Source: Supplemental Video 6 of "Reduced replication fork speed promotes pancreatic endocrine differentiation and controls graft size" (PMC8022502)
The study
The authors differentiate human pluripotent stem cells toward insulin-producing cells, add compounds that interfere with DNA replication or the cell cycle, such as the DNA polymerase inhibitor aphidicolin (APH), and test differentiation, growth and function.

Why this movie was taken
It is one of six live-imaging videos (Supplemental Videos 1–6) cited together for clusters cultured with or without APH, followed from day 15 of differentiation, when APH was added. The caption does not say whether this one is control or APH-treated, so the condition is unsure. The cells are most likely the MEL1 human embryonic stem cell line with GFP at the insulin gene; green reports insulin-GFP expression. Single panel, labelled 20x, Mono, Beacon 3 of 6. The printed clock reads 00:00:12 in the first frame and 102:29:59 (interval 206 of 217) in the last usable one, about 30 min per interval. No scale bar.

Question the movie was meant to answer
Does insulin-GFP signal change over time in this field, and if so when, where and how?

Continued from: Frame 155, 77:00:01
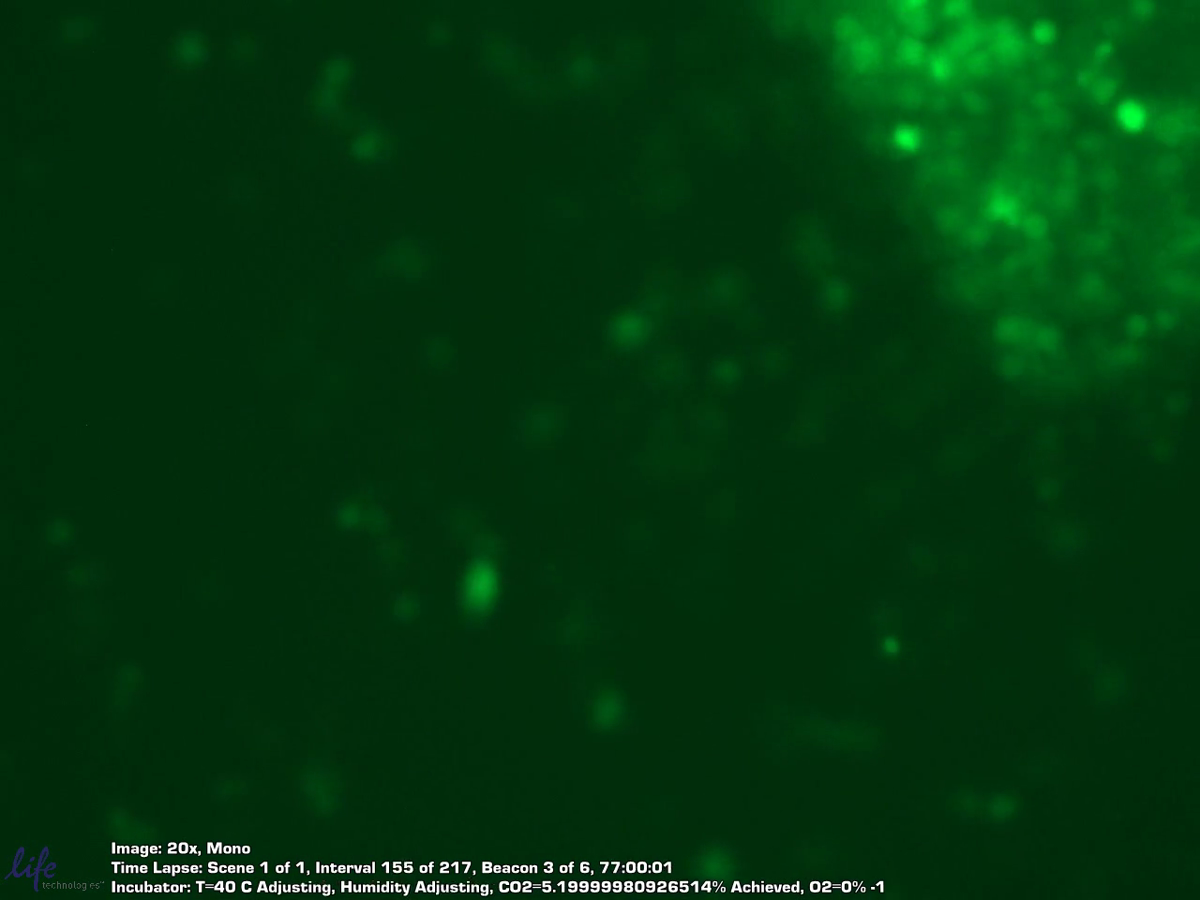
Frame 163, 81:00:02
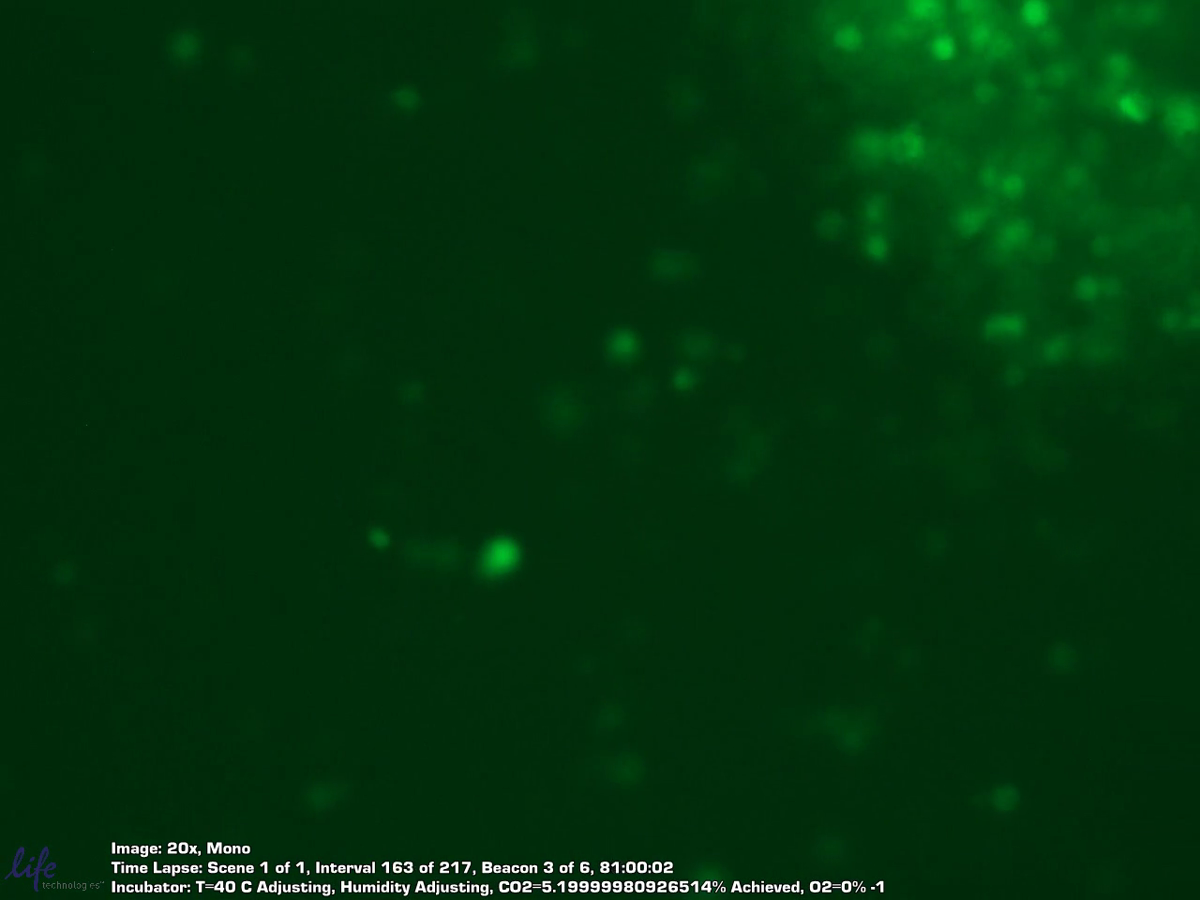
The cluster is loosening more than retracting, and it is losing insulin-GFP: its once continuous margin breaks into separate rounded cells while the lower edge draws in only slightly. The change is clearest from about 79 h, when the mid-margin patch disperses into several discrete bodies. The diffuse insulin-GFP between cells keeps falling, and the cluster region dims by about a fifth in these 4 h. Weakening cell contacts, perhaps from stress, could cause the break-up, as could overlying cells shifting out of focus. Because GFP is long-lived, the dimming is weak evidence that the insulin gene is shutting off, and the sharper cells do not show new activation.

The bright upper-border cell dims by 80.5 h and becomes a broad row of bodies. Overlapping neighbours moving in depth are likelier than division.

One outside body moves inward and joins two fainter ones near the edge, so cells or fragments may gather there even as the border loosens. The small compact body fades after 79 h, consistent with lysis, detachment or defocus. The bright outside body rounds up, is brightest at about 77.5 to 78 h and continues slowly toward the cluster's side; since it stands alone, its staying bright while the cluster dims argues against uniform bleaching.

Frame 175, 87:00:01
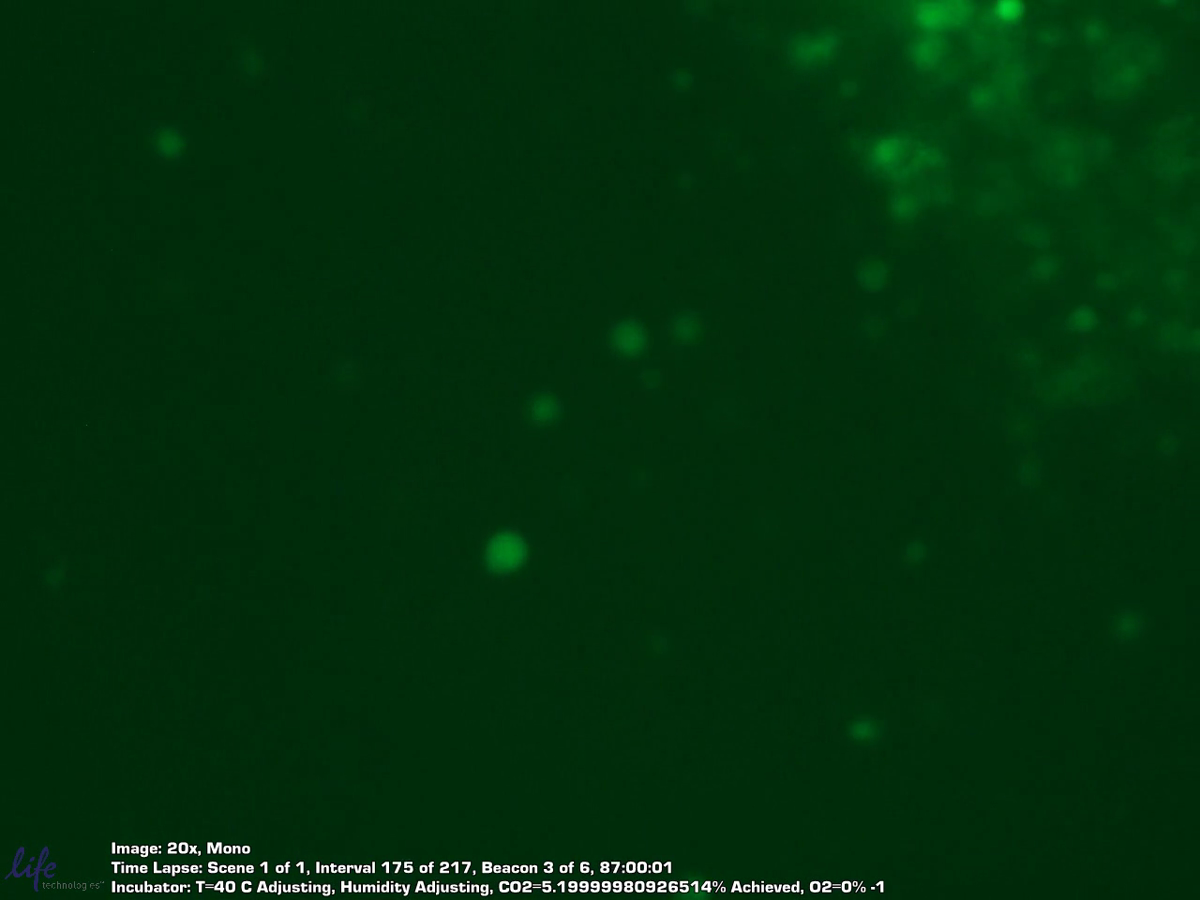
The cluster has stopped retracting and is losing insulin-GFP across its interior and lower border; signal in the cluster region falls by nearly half in 6 h. The haze between cells falls gradually, and the discrete lower-margin bodies fade one after another, mainly from 84 to 87 h. Simple bleaching fits poorly, because the mid-margin clump and some upper cells stay bright. Cell death with GFP leakage, detachment or movement out of focus is likelier than insulin-gene shutdown, although long-lived GFP may also be decaying slowly. The printed 40 °C, if it is the true temperature, could add stress.

Two mid-margin bodies draw together by about 84 h into a mottled clump, so some cells still pack together while others disperse.

Outside, a body between the cluster and the bright outside one looks like two pieces from 84 to 86 h, then a single larger sphere from 86.5 h. Another, close to the edge, turns into a dimmer, smoother sphere by 86 h. Blebbing followed by swelling is possible, as is overlap. The bright outside body becomes a smooth sphere, loses roughly a quarter of its summed signal and hardly moves, so its crawling has apparently ended; this revives early death as an explanation.

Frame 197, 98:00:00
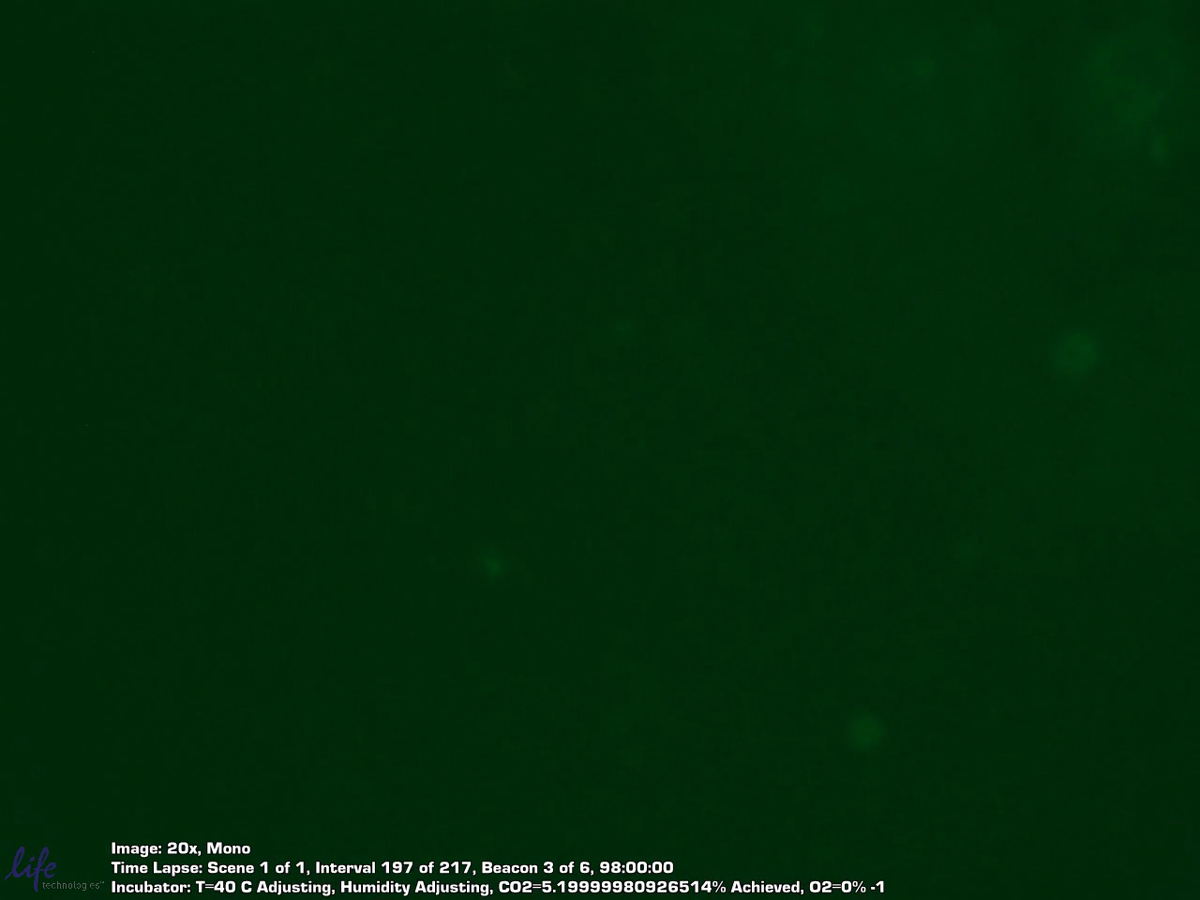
The labelled cells are probably dying one by one, and insulin-GFP is almost gone by 98 h. The losses are abrupt. The bright outside body holds its place and most of its signal until 88 h, then is a faint remnant at 88.5 h, and a large smooth sphere nearer the cluster vanishes in the same half hour. After rounding into a still sphere, so sudden a drop fits membrane rupture far better than slow decay.

Others swell as they dim. The mid-margin clump becomes a pale, enlarged sphere with a compact bright body at its edge by 89 h. The sphere is lost between 90.5 and 91 h, while the compact body stays bright to 96 h, is larger and dimmer at 96.5 h and is gone by 97.5 h. A lower interior cell is compact at 94.5 h and a larger, dimmer sphere from 95 h. This fits membranes failing and GFP leaking out, although defocus could also broaden and dim cells.

A distant compact body still travels several of its own diameters until about 92 h, by crawling or floating, then disappears between 95 and 95.5 h without dimming first.

Such staggered, abrupt losses make uniform bleaching or slow GFP decay after insulin-gene shutdown unlikely as main causes. Cells both inside and outside the cluster are affected, so culture-wide stress is plausible, but APH toxicity cannot be separated from it. The fate of unlabelled cells is unknown.

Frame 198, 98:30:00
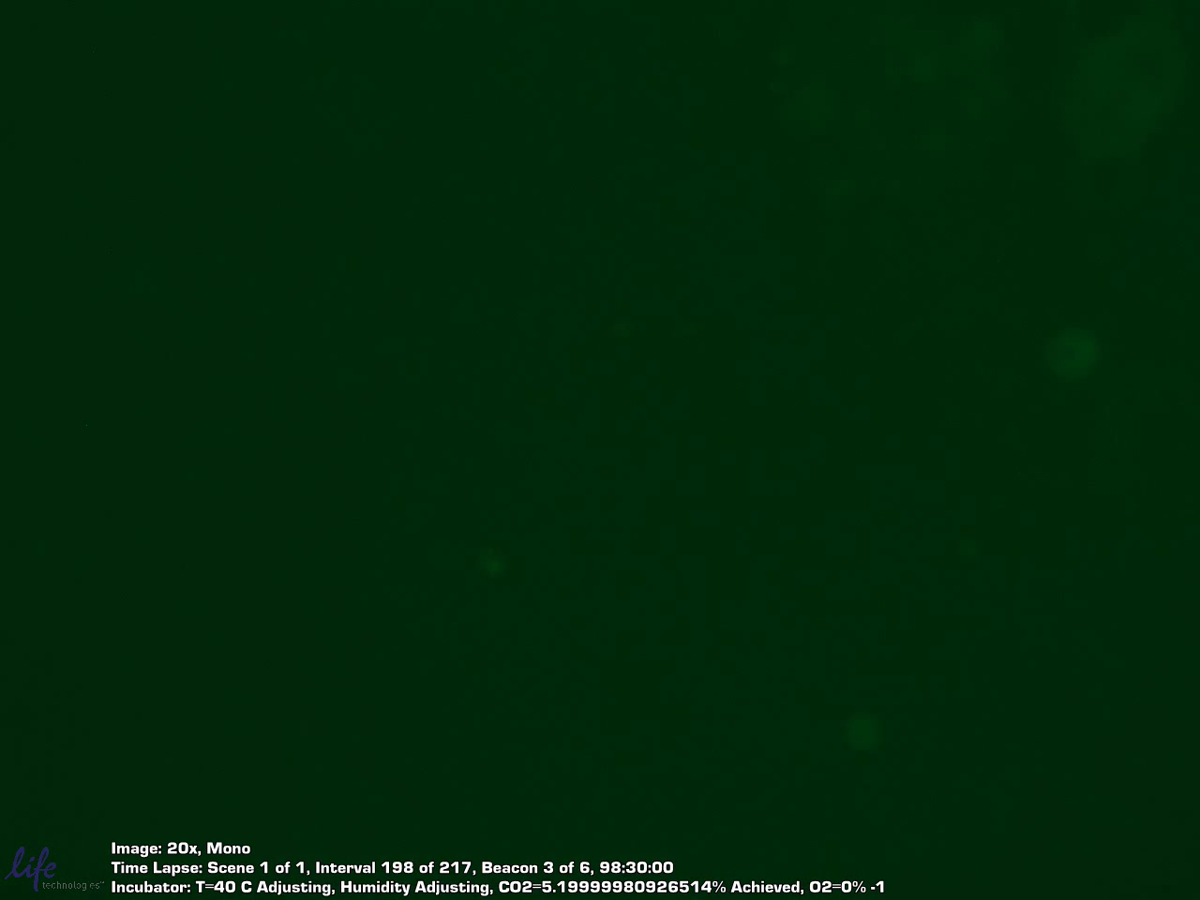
Insulin-GFP does not recover in this half hour. The three isolated bodies still carrying weak signal stay in place, with no crawling or regrouping, as expected of dying or dead cells that have stopped remodelling their adhesions, although half an hour is too short to prove it.

In the upper part of the former cluster, a hazy patch now reads as a large, pale oval with a darker middle, and several small, weak bodies beside it become somewhat easier to see. The small bright spot next to the oval is no longer evident. It may have lysed, detached or left the focal plane. Background drops across the whole field at this moment, inside and outside the former cluster, so the loss of haze and the clearer outlines probably reflect an imaging change more than any renewed insulin-gene activity or sudden cell event. The oval could be a swollen remnant or clump. Some pale material therefore persists, so "almost gone" meant near background rather than absent.

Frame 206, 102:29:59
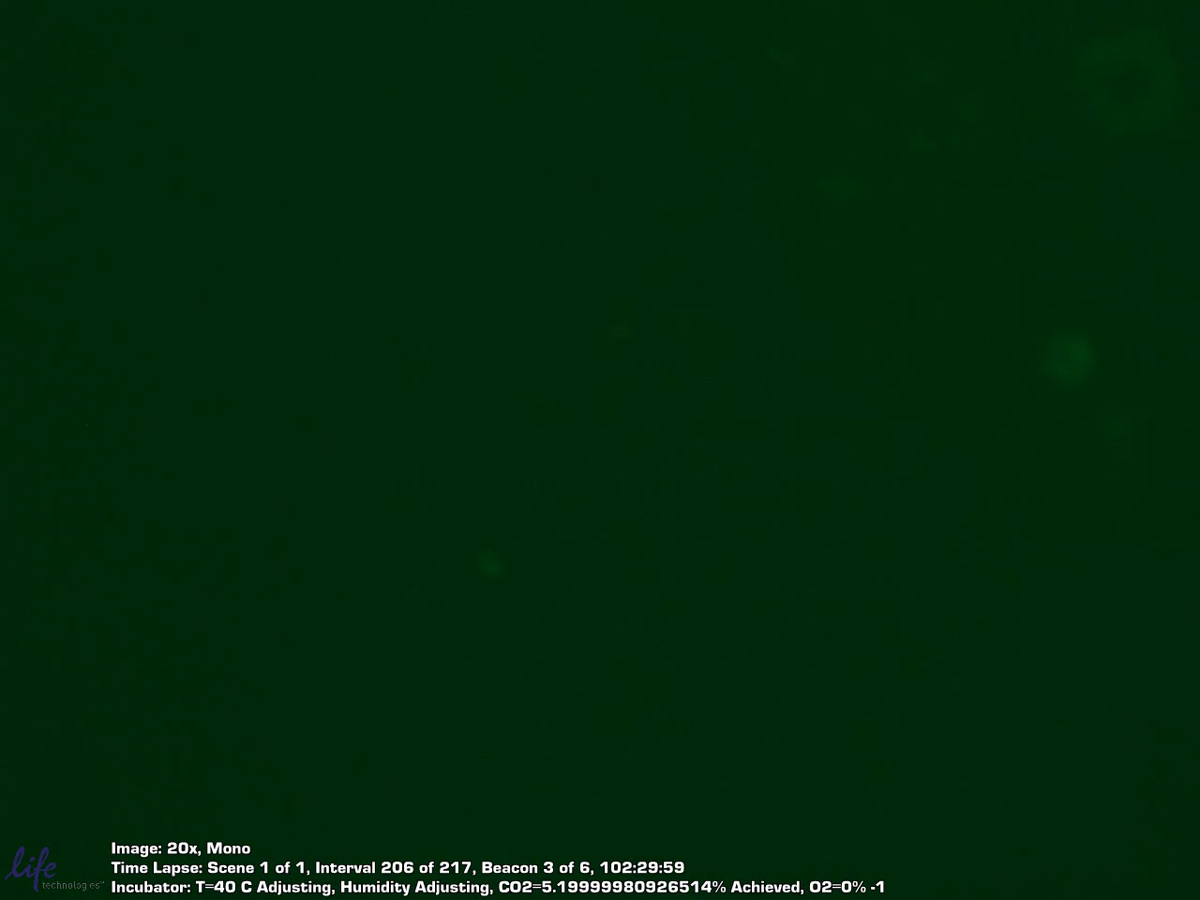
The last labelled cells keep disappearing singly, with no return of insulin-gene activity. The lowest isolated body holds its place and brightness until about 100 h, then is gone by 100.5 h, while the other two isolated bodies remain. So abrupt a loss of one body fits lysis or detachment better than bleaching, slow GFP decay or a general focus change. The two survivors stay put without crawling, which supports my reading that they are dying or dead.

The pale oval in the former cluster contracts into a ring around a dark centre by 99.5 h and keeps that form, while the small bodies beside it fade gradually. It is probably a swollen, emptied remnant or a clump of debris, though a large vacuole is possible.

Overall, insulin-GFP spread gradually from about 18 h, kept accumulating until about 65 h, held level to about 73 h and then fell, with most of it gone by 90 h. Without the condition or a viability marker, this cannot be attributed to APH.

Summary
Pancreatic progenitors leaving the cell cycle can become beta-like cells that switch on insulin; here GFP reports that gene with a lag. At the start only two cells stand out and about ten glow faintly. Labelled cells multiply gradually from about 18 h, and by 39–48 h insulin-GFP fills much of the cluster. The cluster's edge then retracts, fastest until about 70 h, probably through tension and lost adhesion, leaving faint bodies behind. Summed insulin-GFP keeps rising to about 65 h although the labelled area shrinks, so reporter is probably still being made and not only crowded together. It is level until about 73 h, while the shrinking cluster looks brightest at 70–75 h, then falls as cells round up. Half is gone by about 83–86 h. From about 79 h the border breaks apart, and bodies then swell, dim or vanish within half an hour, leaving traces by 98–102.5 h. Cell death is the likeliest cause, but no viability marker confirms it.

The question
Yes, insulin-GFP changes: it rises and then collapses. The movie answers when and where fairly clearly, but how only partly. The 00:00:12 and 48:00:05 frames show the spread from scattered cells to many cells in the cluster. The 63:00:04 frame shows more total signal in a smaller area, 77:00:01 shows the decline already begun, and 102:29:59 shows near-complete loss. The rise probably includes new insulin-gene activation and more GFP per cell: labelled cells increase, and one cell isolated outside the cluster also brightens between 48 and 77 h, where packing cannot help. The loss fits death or detachment better than gene shutdown. All five companion videos also rise, peak at about 63–70 h and collapse, so, if they include both conditions as cited, the loss is not specific to aphidicolin. Videos 4–6, including this one, lose half their signal at about 83–87 h, and Videos 1–3 at about 74–77 h. That could be a condition difference, but the captions do not say which group received the drug.

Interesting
1. The cluster contracts unevenly, mainly between about 40 and 70 h, while lower cells lag and then catch up. Tissue tension working against patchy adhesion could explain this. In mouse islets, lowering adhesion to matrix promotes endocrine cell–cell adhesion and aggregation (PMC10482429), so this may be endocrine self-aggregation. I am fairly sure of the retraction, less of its cause. Test with brightfield, actin and adhesion reporters, and myosin inhibition or laser cutting.

2. One bright cell outside the cluster reshapes and reverses direction from about 55 h, gains signal, rounds up, and loses almost all its GFP between 88 and 88.5 h. An insulin-expressing cell may crawl and then rupture. I am moderately sure of crawling, less of its identity. Test with membrane and nuclear labels, a death dye and insulin staining.

3. Labelled cells round up from about 74 h, as total signal starts to fall and before the abrupt single-cell losses, so rounding may be an early sign of stress shared by the whole culture. My confidence is moderate, because focus also changes. Caspase and membrane-integrity dyes with z-stacks, in control and APH cultures at verified 37 °C and 40 °C, would separate drug, heat and imaging effects.

